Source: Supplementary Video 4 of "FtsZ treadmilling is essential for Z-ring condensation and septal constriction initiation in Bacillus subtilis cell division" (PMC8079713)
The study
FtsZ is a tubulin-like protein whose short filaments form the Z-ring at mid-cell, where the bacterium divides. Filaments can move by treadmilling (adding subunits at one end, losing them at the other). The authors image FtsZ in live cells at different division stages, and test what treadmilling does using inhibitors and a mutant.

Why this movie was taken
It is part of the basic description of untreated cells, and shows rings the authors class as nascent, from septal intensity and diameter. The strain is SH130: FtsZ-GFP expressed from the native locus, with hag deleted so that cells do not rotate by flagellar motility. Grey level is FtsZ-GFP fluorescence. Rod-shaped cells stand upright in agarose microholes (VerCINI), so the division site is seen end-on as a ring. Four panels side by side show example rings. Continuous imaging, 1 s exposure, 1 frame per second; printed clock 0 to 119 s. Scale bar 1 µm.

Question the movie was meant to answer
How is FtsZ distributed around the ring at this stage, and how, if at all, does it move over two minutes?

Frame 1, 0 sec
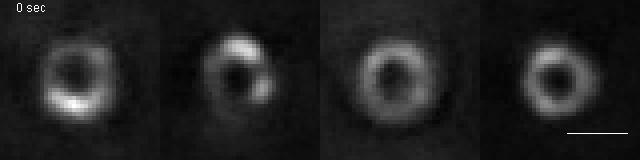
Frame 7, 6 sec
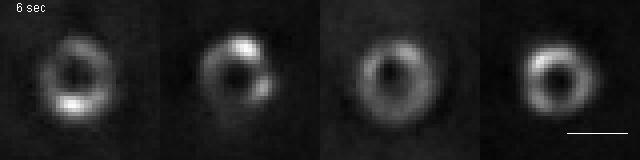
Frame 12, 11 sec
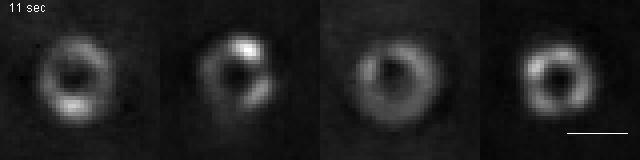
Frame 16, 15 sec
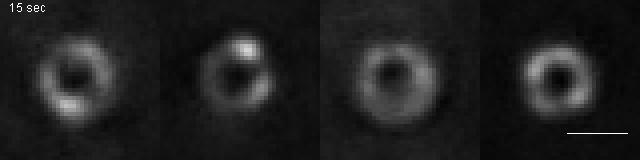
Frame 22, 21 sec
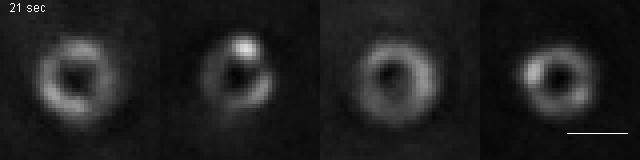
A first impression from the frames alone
One FtsZ cluster stays almost in place for about 70 s while FtsZ elsewhere in the same ring moves and turns over. Seen: the cluster near the top keeps its position to about 0.15 µm. It dims, widens into a short bar near 57-64 s and tightens again, while the lower arc of the same ring extends, shifts and disappears. Established: a single treadmilling filament aligned with the circumference should travel, at tens of nm/s. Inference: the cluster may hold balanced opposing filaments, filaments lying obliquely or along the cell axis, or filaments held by bundlers or a membrane site. The widening and tightening without net travel is what a balanced opposing bundle might do. Bleaching can explain part of the dimming but not the fixed position.

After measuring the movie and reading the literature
A standing FtsZ patch: already described and plotted
In one of four young bacterial division rings, a bright patch of the protein FtsZ stays within about 0.18 µm for 77 seconds while FtsZ elsewhere moves, which is the non-moving ("immobile") FtsZ behaviour the authors themselves name, count and plot, almost certainly including this very cell.

Limits first: this movie cannot test subunit exchange, filament polarity or filament orientation, so why the patch stands still is not established, and the finding is one cluster in one of four rings.

FtsZ filaments treadmill around the division site, so an aligned filament should travel. The first reader noticed a patch in the second ring that does not. That is correct. Its net speed is about 0 nm/s for 55 s and 1.5 nm/s over 70 s, wandering within about 0.18 µm. The same tracker measures 18 nm/s and 0.87 µm for a moving cluster in panel 4. The ring's dark centre is stable and a second patch in the same ring shifts and fades, so drift and whole-cell rotation do not explain it.

Searching all rings the same way, a dwell of 77 s is found only here: 1 of 4 nascent rings, 0 of 4 mature rings, where the longest are 20-27 s; the other nascent rings reach 24-40 s. The looser angular-pattern measure persists in 3 of 4 nascent rings and none of eight later-stage rings. Against a clean contrast, slow tracks appear at both stages with my linker: 19 of 27 nascent, 7 of 13 mature. Video 3 is the panel 4 cell and not a repeat.

The patch does not look inert. It dims, brightens again under all four baselines tried (x1.28 to x2.59), widens from 0.33 to about 0.5 µm, and after about 78 s becomes two ridges moving apart. Bleaching cannot cause brightening, and radial width gives no sign of a focus change. Exchange or gain of material is my inference.

The source paper already says this. The movie's title calls nascent filaments "often static"; the text gives 35% immobile in nascent rings against 15% and 13% later, and collisions with temporary arrest. Fig. 1 and Supplementary Figs 9-11 show standing tracks, near-zero speeds, simulations of the measurement, and lifetimes up to about 118 s. The first kymograph of Supplementary Fig. 7a appears to be this very cell. Reviewers asked for the cause; the authors suggest low FtsZ or anchor/accessory proteins.

Left over is the history of one cluster. Opposing filaments in balance fit it, but so do non-treadmilling turnover, oblique filaments or a neighbour arriving. In vitro, ZapA makes patterns more static while filaments stay parallel, which weakens that route to opposing bundles. A real observation, already named, counted and plotted.

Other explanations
1. Filaments that bind and turn over without treadmilling (low local FtsZ, or anchor/accessory control): the authors' own suggestion. For: standing position with fluctuating brightness. Against: does not by itself predict two arms leaving. About 0.35.
2. Filaments oblique or along the cell axis, travel hidden end-on: nascent rings are axially wide and modelled misaligned filaments have vanishing speed, but strongly misaligned ones die in seconds. About 0.15.
3. Several short-lived clusters succeeding each other at one spot, or a new one arriving beside it: not excluded; paper lifetimes are mostly near 30 s with a tail to about 118 s. About 0.09.
4. Inert aggregate: against, brightness regained, width change, dissolution. About 0.03.
5. Registration, drift, bleaching or denoising: against, stable hole, relative motion, non-monotonic brightness, moving control. Displayed movies are denoised and background-subtracted, so small intensity changes carry processing. About 0.03.

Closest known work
Nearest: PMC8079713 (opened; the source). Same: immobile FtsZ in nascent rings, counted, with almost certainly this cell plotted. Left over: only the width and brightness history of one cluster, and its late splitting.
PMC11473364 (opened): treadmilling model; misaligned filaments stall and die, ordering the B. subtilis ring. Same theme; differs, simulation, and strongly misaligned filaments live seconds.
PMC6917738 (opened): in vitro FtsZ-FtsA-ZapA; pattern becomes more static, filaments stay parallel. Differs, in vitro; speaks against ZapA-made antiparallel bundles.
PMC6386697 (opened): S. pneumoniae nascent rings; single FtsZ molecules static about 12 s inside treadmilling bundles. Differs, molecule level and species.
PMC6016244, PMC5979038 (not opened, search openings only): anchor- and density-dependent FtsZ dynamics in vitro.

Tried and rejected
First script failed on a missing module. Gaussian tracking is unreliable after about 65-75 s (width hits bounds); later arm speeds come from ridge positions instead. Bleaching as sole cause of dimming rejected: rest of ring falls about 20-25%, cluster excess about 65% before rising. My earlier "+70%" recovery is narrowed: x1.28 to x2.59 depending on baseline. The 30 s correlation does not show 70 s standing clusters in three rings: only panel 2 has one. The share of slow tracks does not separate stages cleanly (19/27 versus 7/13) with my linker. Video 3 rejected as a repeat. Drug-arrested movies not opened; panel 4 is the moving control. Searches for opposing-bundle standing clusters in vivo returned no direct match, which is not proof of absence.

